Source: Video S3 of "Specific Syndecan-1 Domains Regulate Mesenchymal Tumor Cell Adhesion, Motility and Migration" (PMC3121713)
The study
The authors stably transfect two human mesenchymal tumor cell lines, B6FS fibrosarcoma and STAV-AB malignant mesothelioma, with full-length syndecan-1 (a transmembrane proteoglycan) or truncated variants, all fused to EGFP, and test adhesion, chemotaxis, random movement and wound closure.

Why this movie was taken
It is one of ten movies, one per transfectant, from the random movement assay. It shows B6FS cells carrying 77/EGFP, a syndecan-1 construct lacking the whole extracellular domain; cells with EGFP alone, in another movie, are the control. Cells were seeded in a glass-bottom 12-well plate, incubated at 37°C for 6 hours, then moved to an inverted microscope and kept in normal culture conditions. Single panel, greyscale image with no fluorescence colour shown; 10× dry objective, one image every 15 min for 16 hours (65 frames). No scale bar or clock is visible in the frames supplied. Individual cells were tracked for total distance and final displacement.

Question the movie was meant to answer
How do individual cells carrying this construct move over the 16 hours, and how far do they end from where they started?

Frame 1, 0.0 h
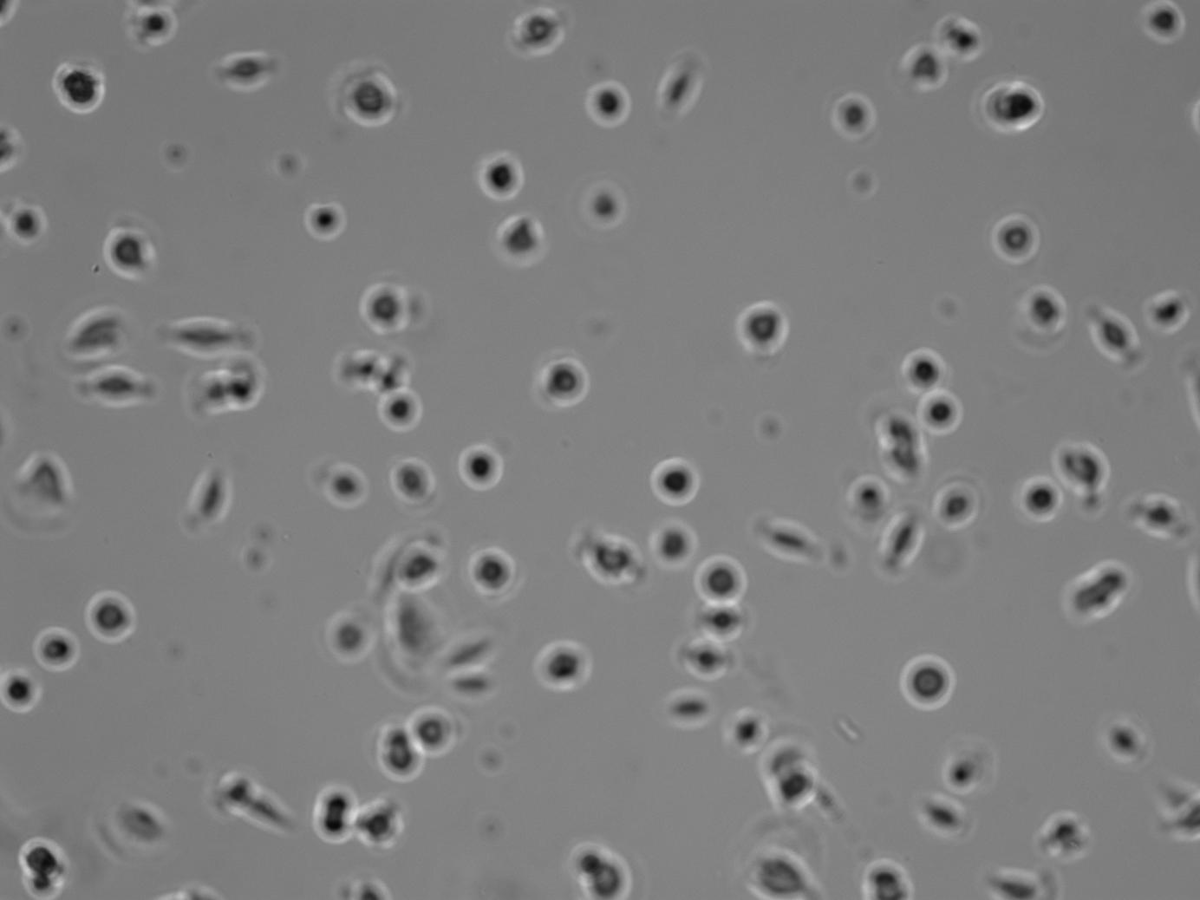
These are B6FS fibrosarcoma cells, mesenchymal tumour cells that normally crawl by pushing out actin-rich protrusions, gripping the substrate through integrins and pulling the rear forward. Syndecan-1 works alongside that machinery: its ectodomain carries heparan sulfate chains that bind matrix and growth factors, while the membrane-spanning and cytoplasmic parts support clustering and links to the cytoskeleton. The 77/EGFP construct lacks the whole ectodomain, so it cannot bind matrix through those chains, though it could still engage partners in the membrane or inside the cell. With no imposed gradient or wound, the film tests how these cells wander on their own, and whether their paths carry them away from the start or fold back on themselves.

About six hours after seeding, the population is only partly spread. Most cells are still compact and round, their dark centres and bright halos reflecting thick, refractile bodies. A minority have elongated into spindles, and a few have flattened into broad, faint shapes, so adhesion and polarisation are well under way in some cells and barely begun in others. Many cells stand alone with open substrate around them, while others touch in pairs or short chains, which may be chance landings, incomplete dissociation or recent divisions. A still frame cannot show which round cells are attached, dividing or dying, and the construct's effect can be judged only against the EGFP control.

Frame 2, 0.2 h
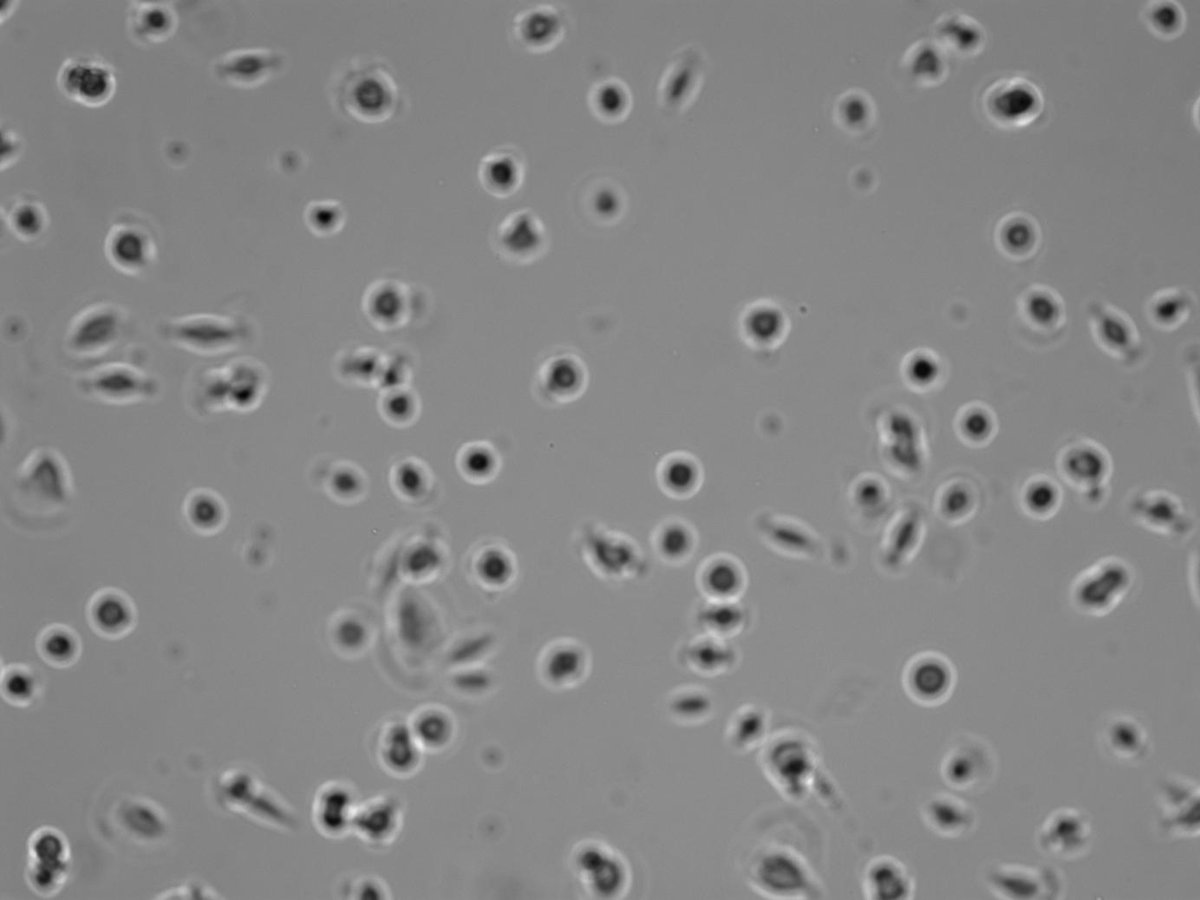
Most cells hold their place and shape over these 15 minutes, so net migration has barely begun; the clearest changes are in adhesion and shape. One isolated spindle at mid-left withdraws both tapered ends and becomes a compact, refractile sphere almost where it lay. It must have released much of its grip and contracted its cortex, probably rounding up for mitosis, although simple loss of adhesion would look the same until daughters appear or it respreads.

On the right, one of two touching round cells separates from its partner and ends about one cell width away, still round and without a visible protrusion. That suggests a loosely held cell rolling or drifting more than crawling, and such steps would inflate tracked distance without reporting motility. Near the left edge, a compact cell at the top broadens into a lumpy, two-lobed body and another at the bottom becomes more clearly bilobed; both could be dividing, but blebbing or overlapping neighbours remain possible.

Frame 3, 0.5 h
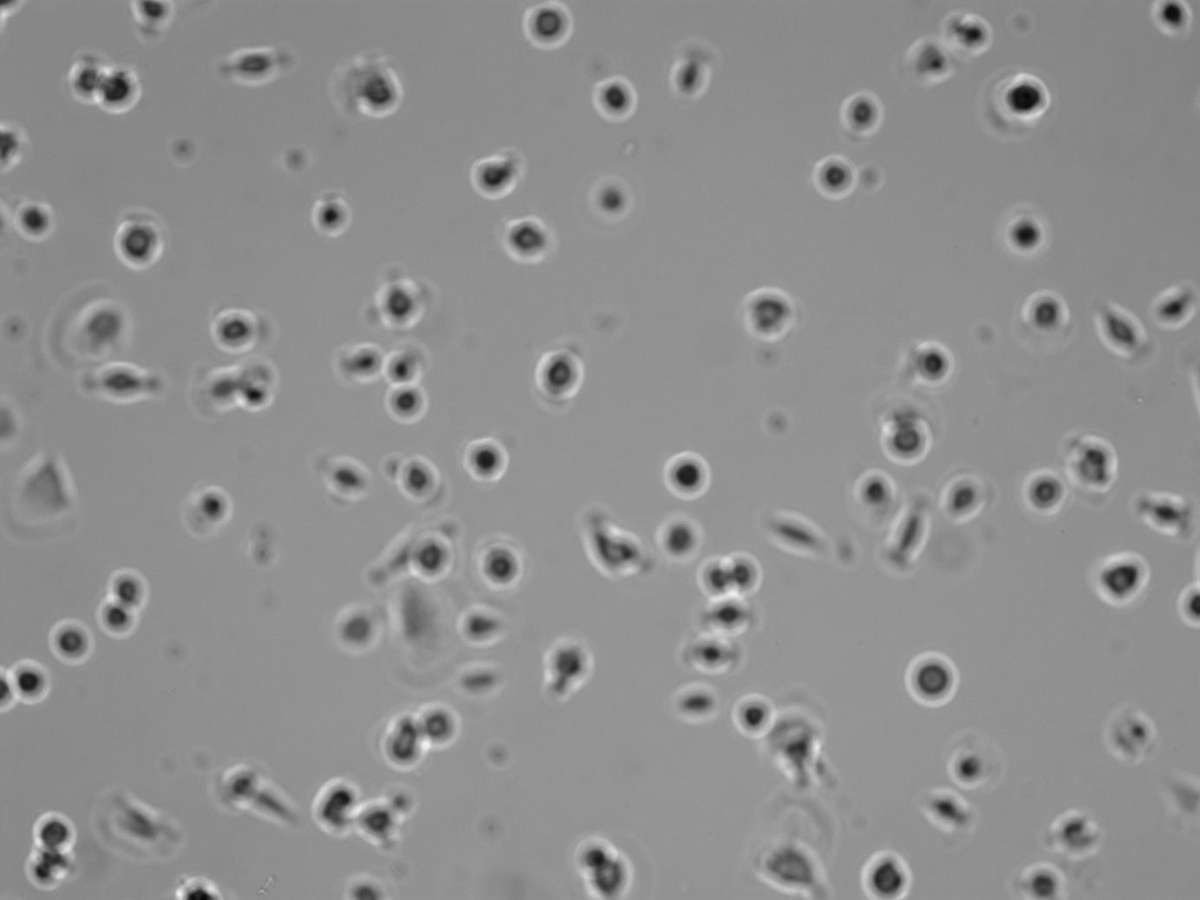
Several cells appear to be completing division, while others are still changing their grip on the substrate. At left, a single round cell becomes two smaller, touching bodies of similar size, and the round cell atop the central column likewise becomes a side-by-side pair, as expected if a contractile ring cleaved each within 15 minutes. The lumpy cell near the upper-left corner also resolves into two round bodies, supporting the earlier suggestion of division.

Two lobes do not always lead to division, however: the bilobed cell at right draws back into one compact body, probably through cortical contraction. Of two neighbouring spindles at left, one rounds up, while the other flattens into a broad, thin sheet, probably by actin-driven spreading.

A round cell also appears on open substrate at upper right, probably arriving from suspension. Most cells barely relocate beyond a small shared shift, probably stage drift, so directed crawling is still not evident.

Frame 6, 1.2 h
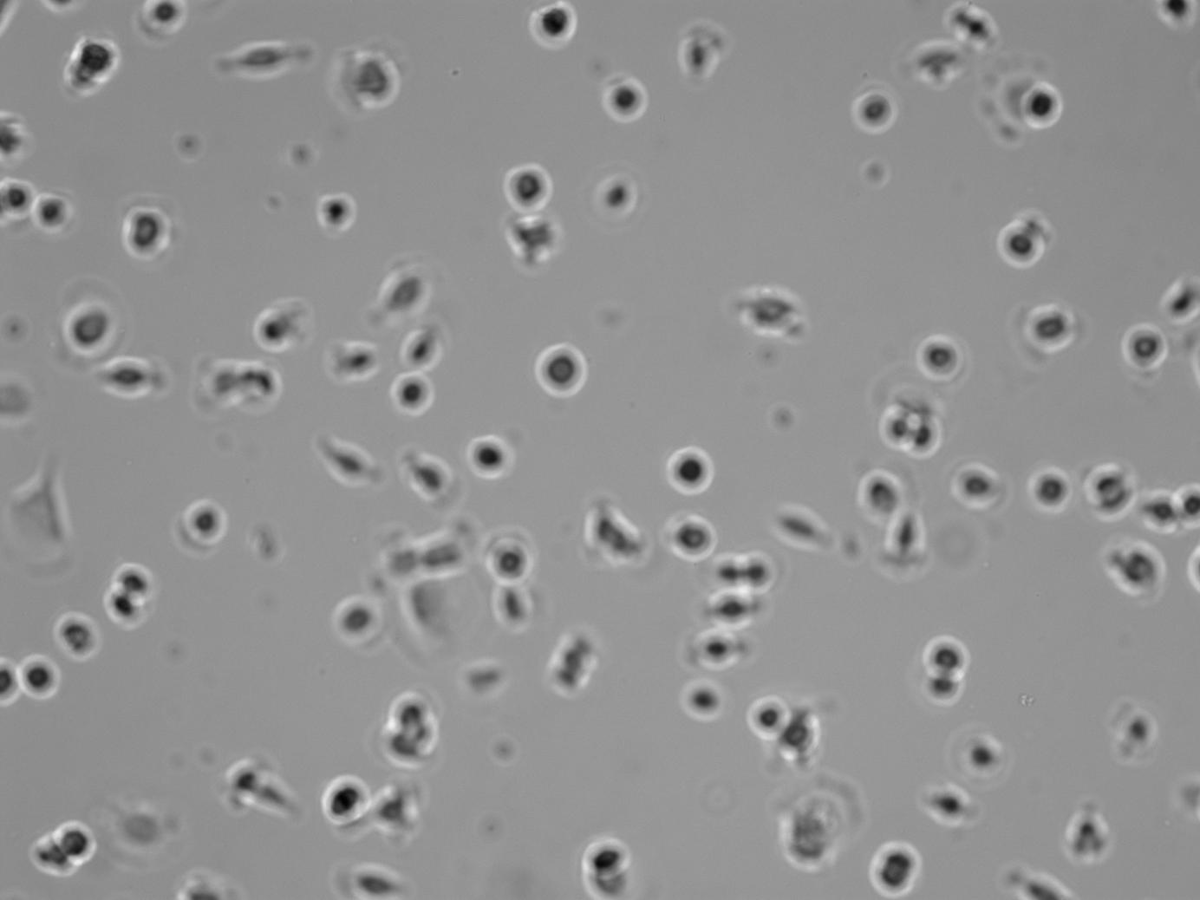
Cell division and changes in grip still dominate over crawling. The large isolated round cell at lower right gives the clearest sequence: it darkens and becomes more refractile, has become two touching bodies by 1.0 h, and the pair then turns to a new orientation, as expected if a contractile ring split a weakly anchored mitotic cell. Above it, another round cell becomes two-lobed by 1.2 h, probably also cleaving.

The upper-left pair called a likely division earlier has closed back into one lumpy mass, so overlap or blebbing is again possible there; the pair atop the central column stays paired.

Adhesion goes both ways: a round cell right of centre flattens into an elongated shape, while a spindle near the right edge and an elongated cell in the centre round up.

One round cell seems to travel a long, nearly straight path toward the right edge without visible protrusions, probably loosely attached and carried by fluid, though 15-minute gaps leave its identity uncertain.

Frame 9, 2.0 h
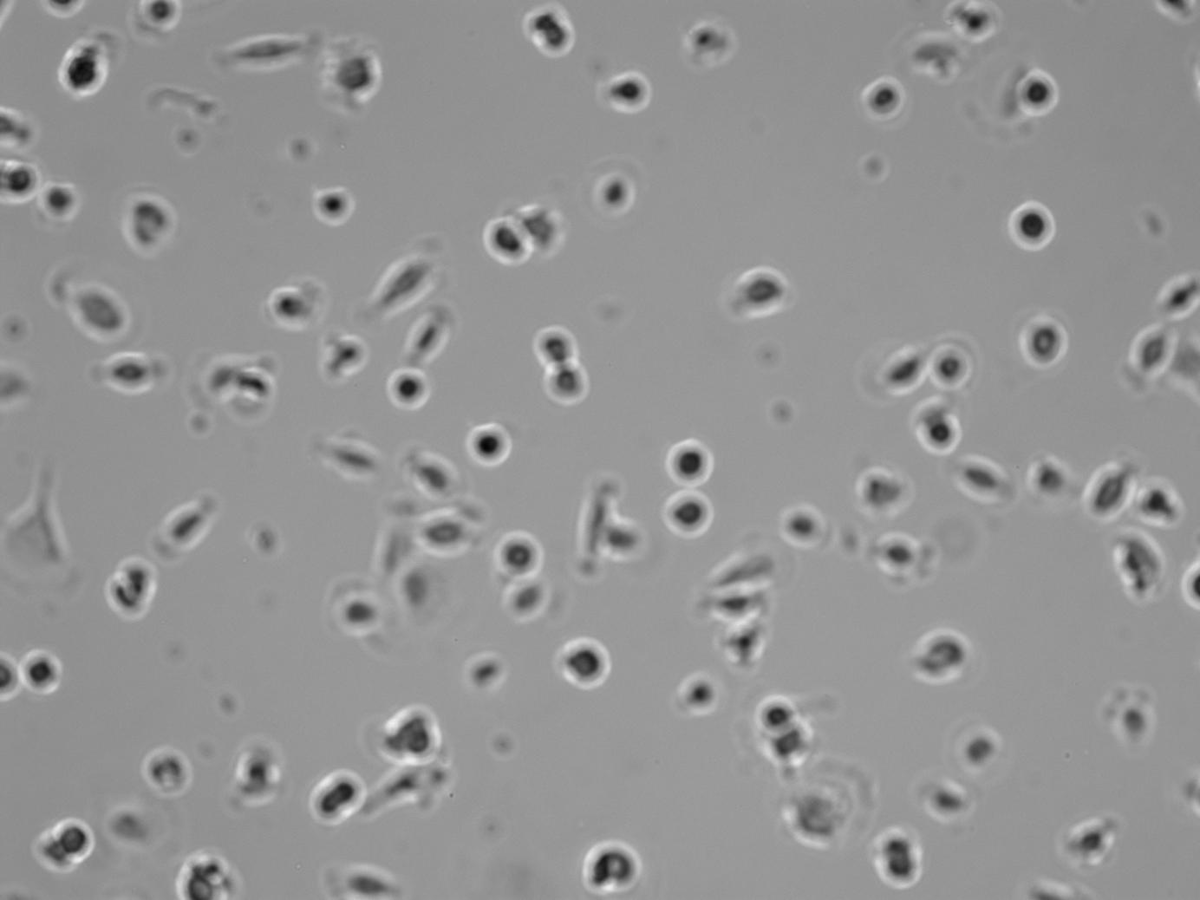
The population is still dividing while more cells gain polarity, but crawling remains limited. The large isolated cell left of centre stays spherical and refractile through 1.8 h, then appears as two equal touching bodies at 2.0 h, as expected when a mitotic cell completes its furrow within one 15-minute interval. A round cell near the top pinches into a pair by 1.8 h, and its halves then draw closer and turn.

The lower-right pair I called the clearest division now shares one broad, lobed outline; daughters flattening against each other, or failed cytokinesis, are both possible.

Grip is strengthening in some cells: a round cell at left becomes a spindle by 2.0 h, and a spindle left of centre lengthens, probably through actin protrusion and new adhesions. Right of centre, another spindle instead rounds up by 1.8 h without yet dividing. These changes happen nearly in place, so shape activity is not yet producing much displacement.

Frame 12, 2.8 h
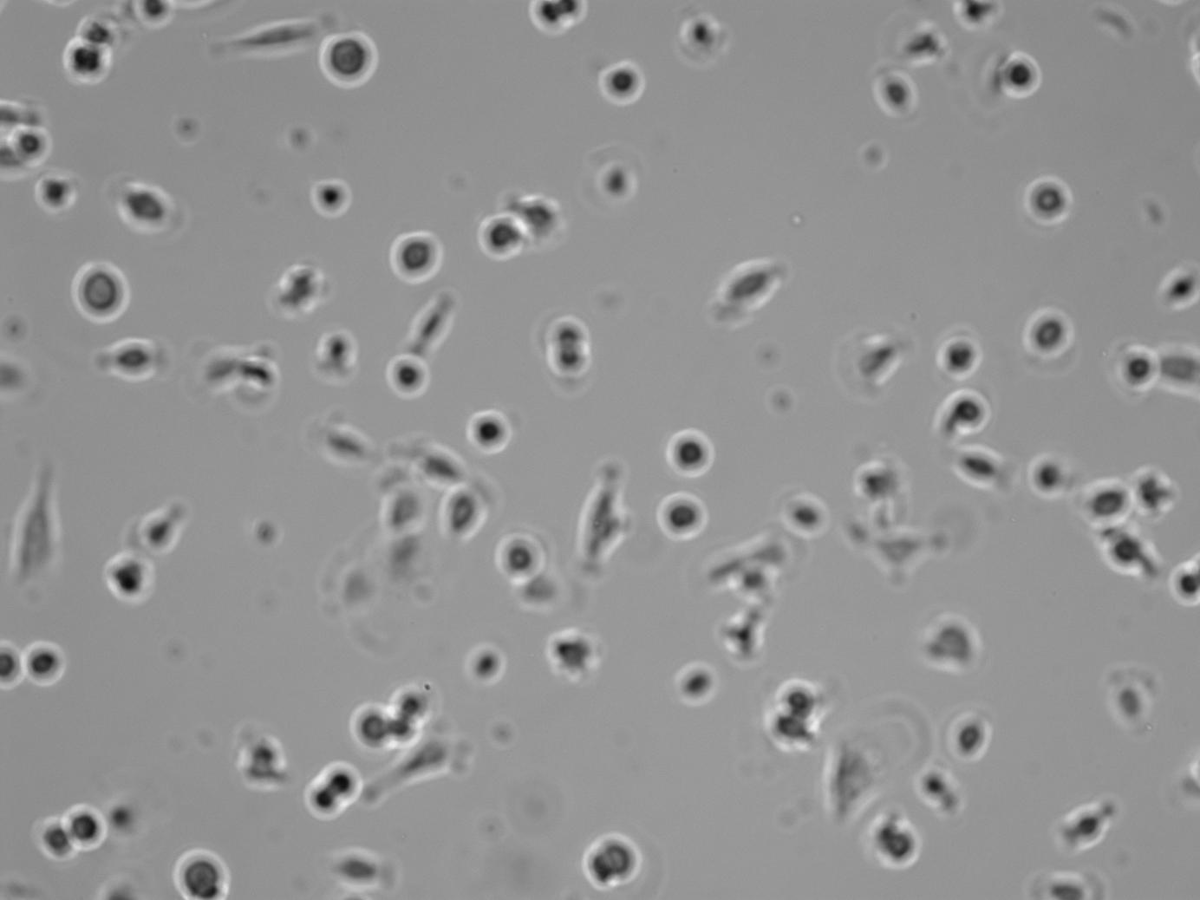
Cells are switching between gripped and rounded states, and most do so where they stand. Two elongated cells left of centre keep their shape through 2.5 h, then become smooth, refractile spheres within one interval, with little displacement. Such rapid cortical contraction and adhesion loss suggests mitotic entry, though no daughters are visible yet. The ragged cell near the top also becomes spherical by 2.5 h.

The pair that appeared at 2.0 h, left of centre, draws into one shared outline with two dark bodies, probably daughters pressing together and starting to spread. In contrast, a large round cell below centre abruptly becomes lobed by 2.5 h and stays so; blebbing from division, respreading or early death could explain this.

Elsewhere adhesion strengthens: a compact cell right of centre lengthens into a spindle, another flattens into a thin, several-armed shape, and a broad cell at lower right narrows and elongates. These cells are gaining polarity, but sustained travel is still not evident.

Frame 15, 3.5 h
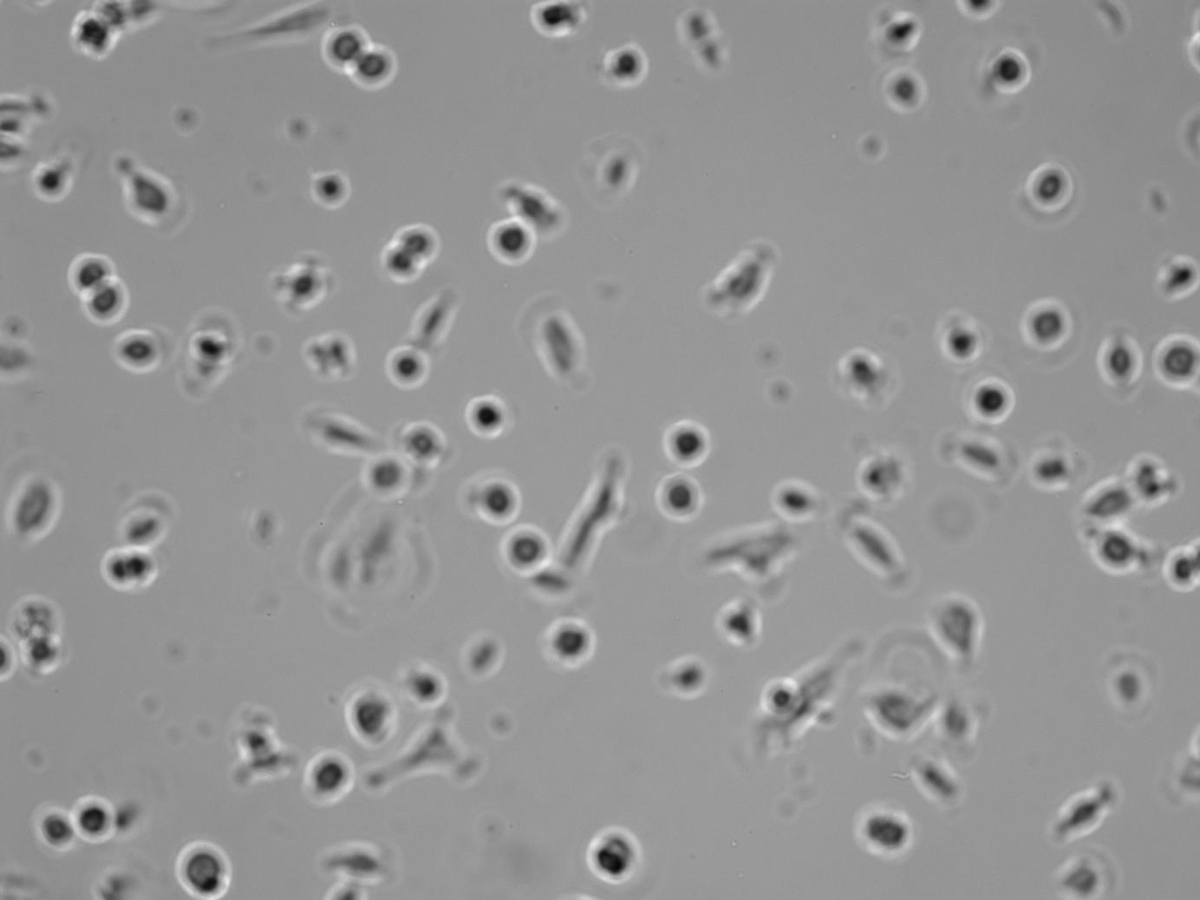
Division is under way in several places at once. Three round, refractile cells become touching, equal-sized pairs, one left of centre by 3.2 h and those at the top and left by 3.5 h. Each appears within one interval, so a mitotic furrow is the best reading. The pair earlier seen inside one outline left of centre instead becomes a single elongated, spreading body, weakening my reading of separate daughters; cytokinesis may have failed or regressed, or one bilobed cell has flattened.

Rounding continues too: the tall spindle at left shortens into an oval, and an elongated cell near the right edge becomes a sphere by 3.5 h, perhaps before mitosis.

Other cells gain grip. The central polarised cell stretches into a long, thin spindle, and a lobed cluster at lower right gives way to a flat, elongated cell with a round one on it. The armed cell right of centre narrows into a spindle. Most still move little beyond their own length, so polarity precedes sustained travel.

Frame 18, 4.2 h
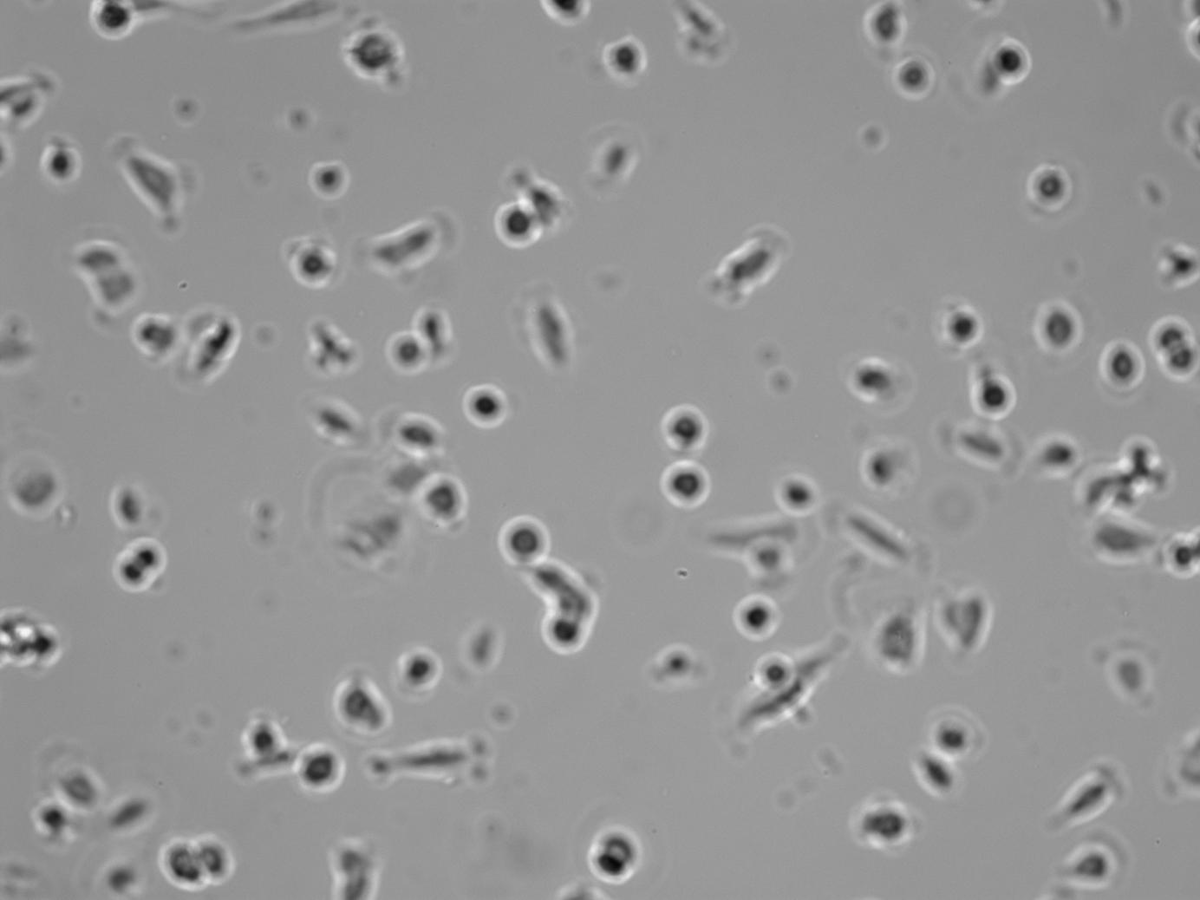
The cells are still changing shape and dividing, but some now show how polarity can be redirected. The central spindle pulls in its far end by 3.8 h, is a compact oval at 4.0 h, then lengthens along a new axis against the round cell beside it. Its rear-front axis was probably dismantled by contraction and rebuilt, so one cell can change direction with little net travel. The three-armed cell at lower left loses its upper arm and becomes bipolar, and at lower right a cell body shifts more than a body width toward its thin sheet, one of the better candidates for real crawling.

New equal pairs arise from the large sphere at lower left by 3.8 h and the one at the right edge by 4.2 h, supporting mitotic rounding there. Of the earlier pairs, the left one flattens together, probably as respreading daughters, while the one left of centre elongates within one outline. The top pair becomes one lumpy mass, so my division reading there is less secure.

